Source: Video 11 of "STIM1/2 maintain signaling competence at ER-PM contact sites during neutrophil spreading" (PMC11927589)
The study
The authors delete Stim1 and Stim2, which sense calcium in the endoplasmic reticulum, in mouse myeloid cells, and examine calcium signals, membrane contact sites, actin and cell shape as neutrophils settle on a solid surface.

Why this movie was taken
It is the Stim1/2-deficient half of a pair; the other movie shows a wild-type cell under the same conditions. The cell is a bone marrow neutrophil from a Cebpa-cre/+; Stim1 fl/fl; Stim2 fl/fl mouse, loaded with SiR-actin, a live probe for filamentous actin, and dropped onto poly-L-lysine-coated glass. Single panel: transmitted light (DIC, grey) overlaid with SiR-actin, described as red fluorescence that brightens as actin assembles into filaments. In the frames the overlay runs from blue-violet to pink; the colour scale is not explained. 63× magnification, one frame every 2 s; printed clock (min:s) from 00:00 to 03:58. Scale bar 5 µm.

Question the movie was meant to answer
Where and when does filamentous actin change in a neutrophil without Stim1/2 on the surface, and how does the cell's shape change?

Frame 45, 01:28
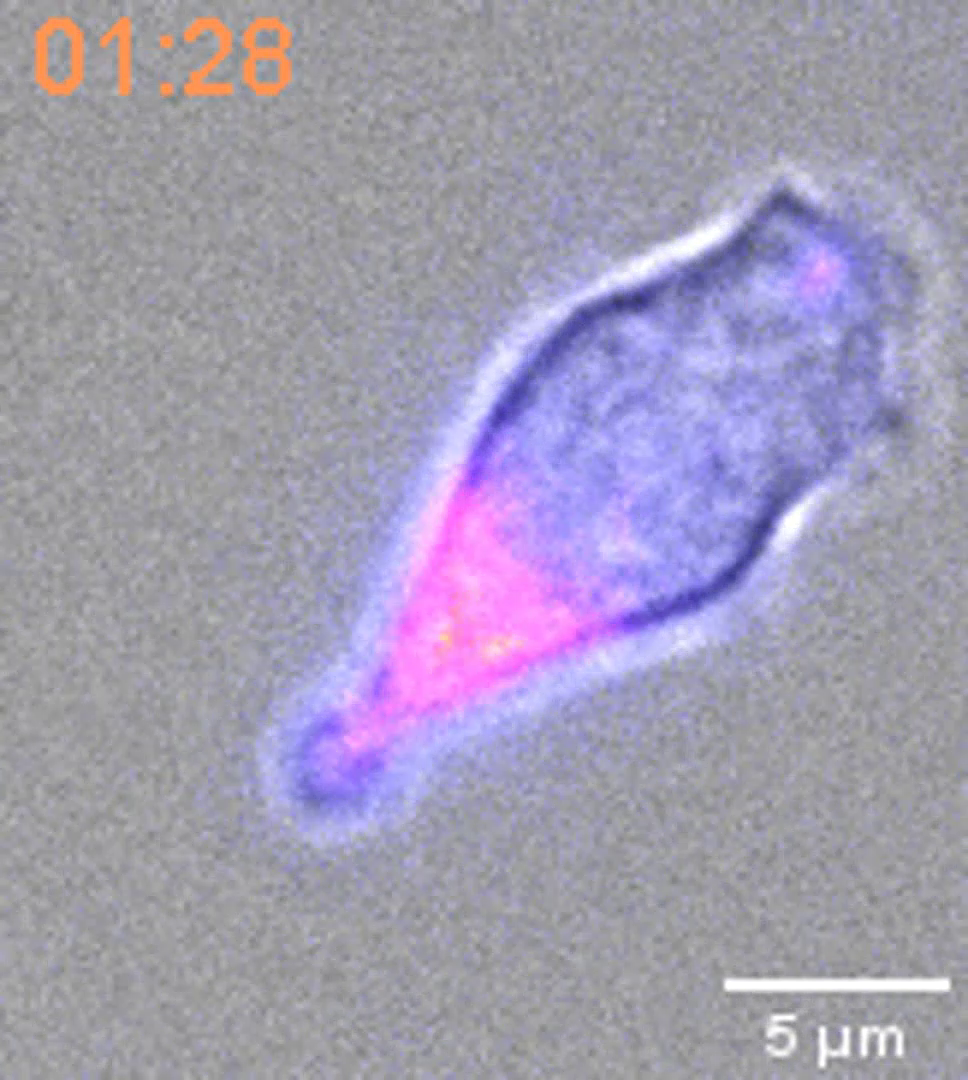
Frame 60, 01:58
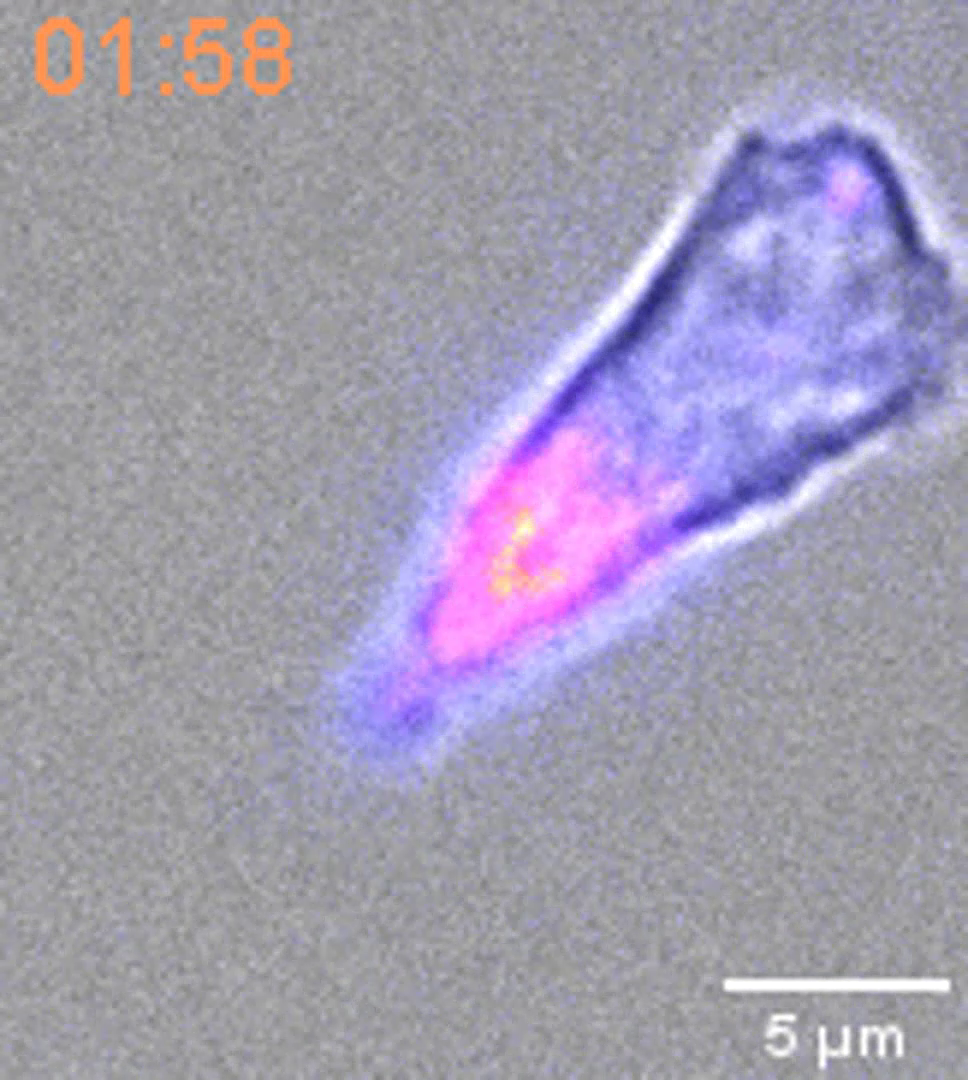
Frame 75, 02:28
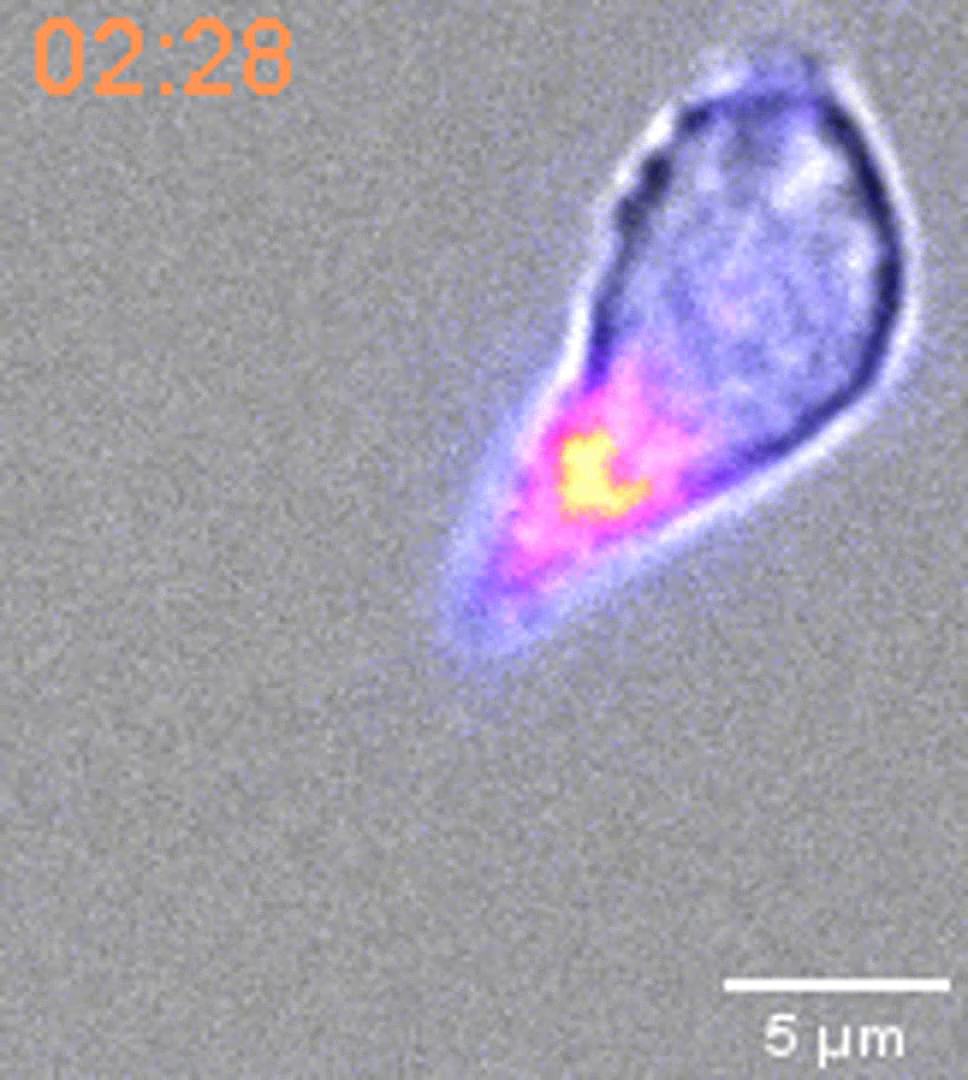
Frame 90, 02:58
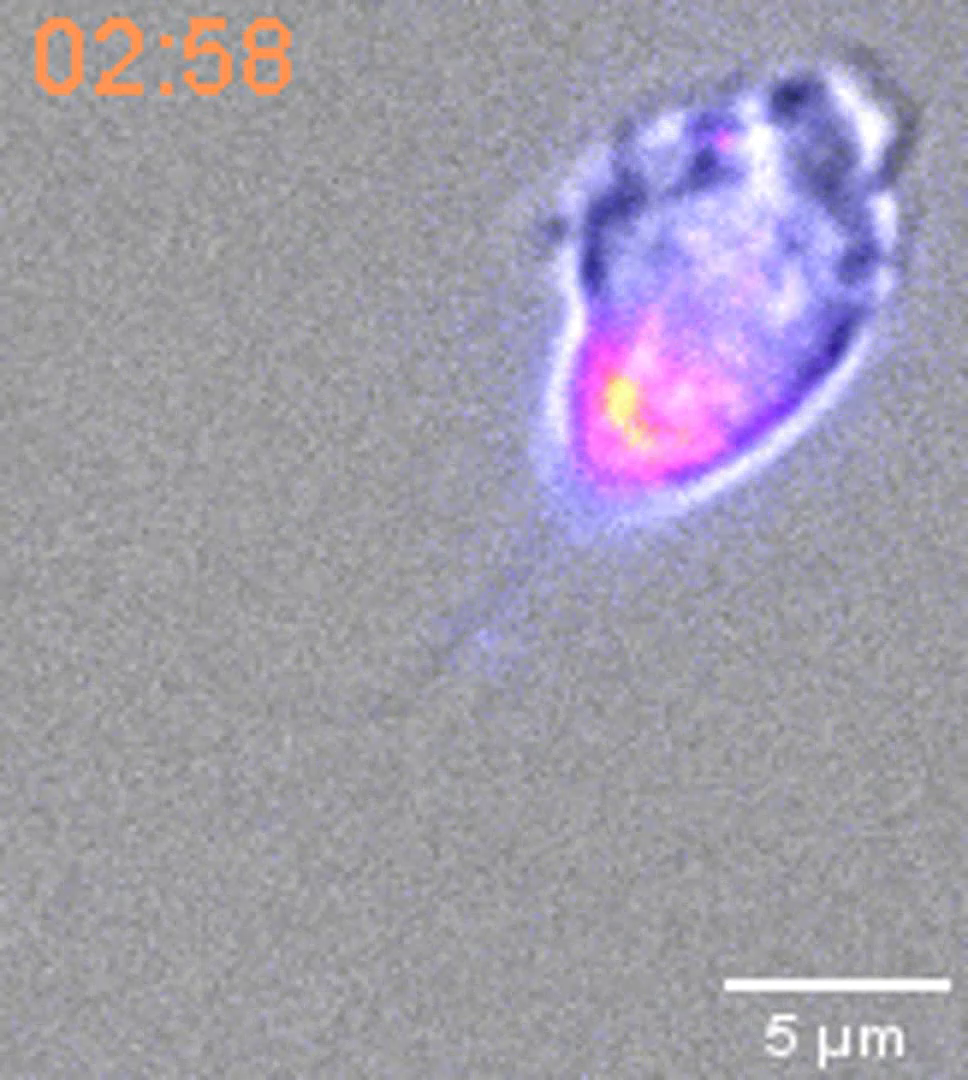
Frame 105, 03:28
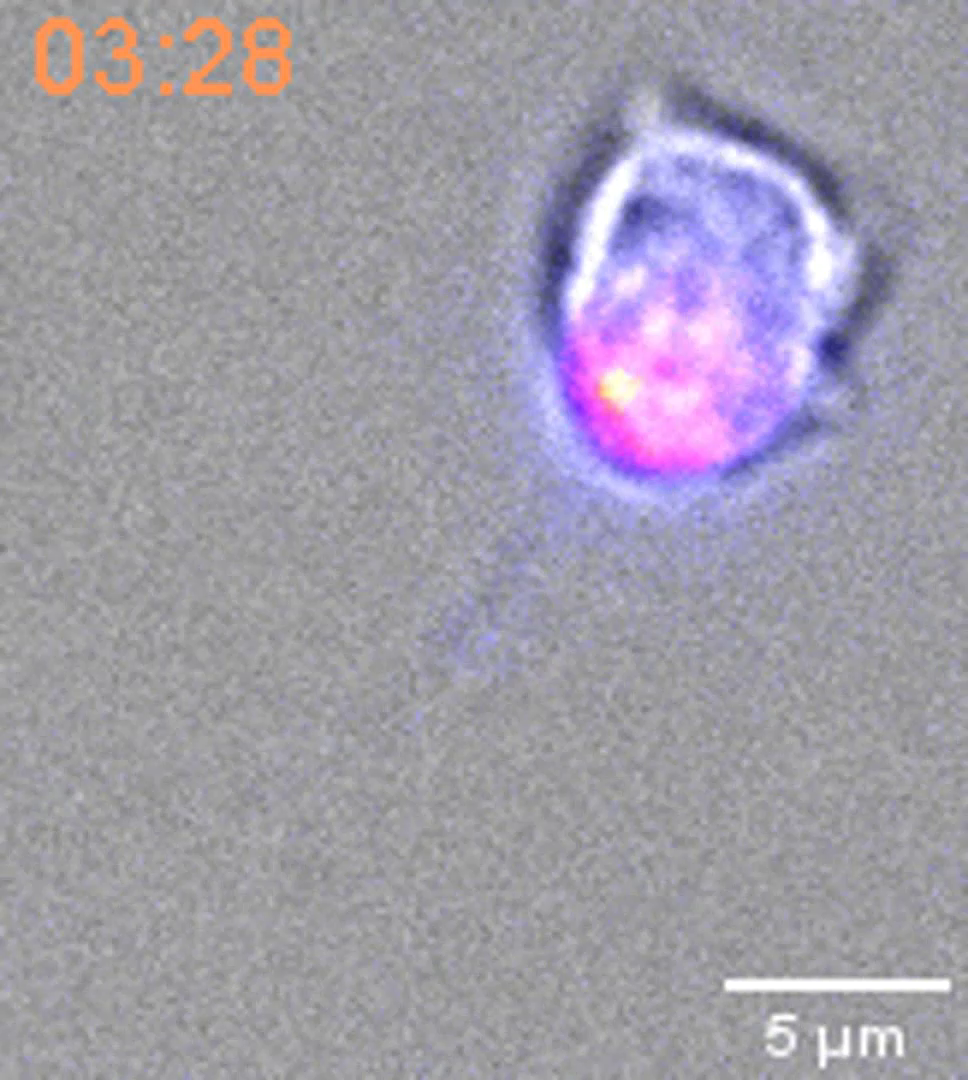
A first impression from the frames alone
Scattered rear patches merge into one hook-shaped internal actin mass that rises and fades with tail retraction. Frames: patches present from about 01:12 condense by 02:08 into one mass nearly 2 µm across that appears separated from both flanks, moves forward with the tail, then shrinks from about 02:44 as the rear becomes blunt. Inference: it may be a contracted actomyosin node assembled under tail tension; other options are actin around the nucleus or centrosome, or probe trapped in vesicles. The summary's comparison finds a much larger mass in the paired wild-type cell, so STIM may influence compaction, but labelling and display could differ.

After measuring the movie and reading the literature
Bright actin core comes and goes at rear
In the one mouse neutrophil filmed without STIM1 and STIM2, the actin-rich rear shows a bright core about 2 µm across that appears and fades once within about a minute and a half while the tail pulls in, but the "scattered patches that merge" are mostly a colour-scale effect, and the one normal cell filmed makes a larger rear mass that does not vanish.

What is missing first: this is one event in one STIM1/2-deficient neutrophil, with no myosin, volume or organelle marker and no second actin probe. The one causal test that could be run, core size against tail speed, was not significant (circular-shift p = 0.19).

A crawling neutrophil pulls in its tail with an actin-rich rear. The first reader saw scattered patches there merge into a hook-shaped mass and suggested a contracted actomyosin node.

The bright core is real. Its area grows from 0.6 µm2 at frame 56 to 2.7 at frames 74-80, halves by frame 86 and is gone by frame 113. The peak time is the same at every colour cut tried. The core is about 2.2 µm long, notched, and travels 2.5-2.9 µm ahead of the tail tip until frame 77.

The merging is not established. The overlay turns a wide middle range of signal into one pink, so specks mark only the highest pixels. The paper's unmixed panel at 80 s shows one continuous wedge; at 120 s it is a compact C-shaped core. A wedge narrows and brightens; separate patches do not visibly fuse.

The cause is open. The likeliest account (about 55%) is brief build-up or compaction of normal rear actin. Rear area stays nearly constant during most of the rise, and the core halves while transmitted-light contrast is steady. Against this, that contrast does change during the rise and reverses after frame 92, so height or focus may contribute. Imaging is widefield. Background falls early and flashes at frames 79-84, but flash-free frames still show the fade. Tail speed peaks after the core has begun to shrink.

The one wild-type cell filmed also gathers rear actin, as a rim and then a filled tail, reaching 10 µm2 and still 5.5 at the end. So a rear mass is not confined to the knockout, but complete disappearance was seen in 0 of 1 wild-type cells. One cell per genotype cannot address STIM.

The paper pictures the core and reports lower, shorter actin increases in knockouts; the passages read do not describe its shape or fade. The nearest known work is minute-scale trailing-edge F-actin oscillation in medaka leukocytes (PMC4197085). In infected human neutrophils, rear F-actin marks failed retraction and uninfected controls had almost none (PMC9630475), which counts against calling the core normal. What remains new is one notched core in one cell. Raw recordings of all cells with a volume marker and a myosin label would be the next test.

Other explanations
1) Projected thickness or focus in widefield without a change in actin density: about 27%. For: widefield; front-rim DIC contrast changes during the rise and reverses after f92. Against: rear area nearly constant during the rise; core halves while DIC contrast is steady (f76-88) and the rear is becoming blunt.
2) Display threshold only: about 3% for the core, which is also in the unmixed 120 s panel; about 85% as the account of "patches merging".
3) Actin around centrosome, nucleus or lysosomes: about 8%. For: off the border. Against: it follows a cone-wide wedge. No marker.
4) Probe trapped in vesicles: about 7%. Against: would not be expected to condense from a wedge and vanish in about 100 s. No second reporter.
STIM controlling compaction: untestable with 1 cell per genotype. In Fig. 7B, by eye, only about two wild-type traces rise steeply, so the filmed wild-type cell may be an extreme one.

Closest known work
Nearest: PMC4197085 (opened, passages). Medaka leukocytes (8 analysed) show periodic trailing-edge F-actin enrichment, period 1.85-3.33 min, accompanying speed boosts; ROCK inhibition alters F-actin. Same: minute-scale rear F-actin accumulation in a moving myeloid cell. Differs: in vivo, Lifeact, STIM intact, oscillating; here one event, no significant speed link. Left as new: only the notched compact core in a STIM1/2-deficient cell, n = 1.
PMC9630475 (opened, passages): H. pylori-infected human neutrophils with failed uropod retraction have F-actin enriched behind the nucleus and at the uropod; fixed. Against the "normal rear" reading: uninfected controls had almost no uropod F-actin.
PMC3808352 (opened, passages): filamin-A, RhoA and myosin needed for mouse neutrophil uropod retraction; no actin core shown in passages read.
PMC12307229 (opened, passages): central F-actin pool in confined leukocytes, in front of the nucleus.
PMC4598863 (search hit only): rear cortical actin in confined Dictyostelium.

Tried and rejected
Full colour inversion: ambiguous in the clipped pink range and false highs on DIC rims; total actin not integrated. Whole-field wild-type area at decoded level 108 or more: may include rims, replaced by the rear-restricted criterion. Patch fusion by component count: 1-4 flickering specks, not trackable. Tail-speed coupling: not significant with circular shifts (p = 0.19); lags broad, best (0.60) with speed 5 frames before area. DIC dark/bright rim area: too noisy, replaced by front-rim contrast. Genotype effect: not inferred, 1 cell each.

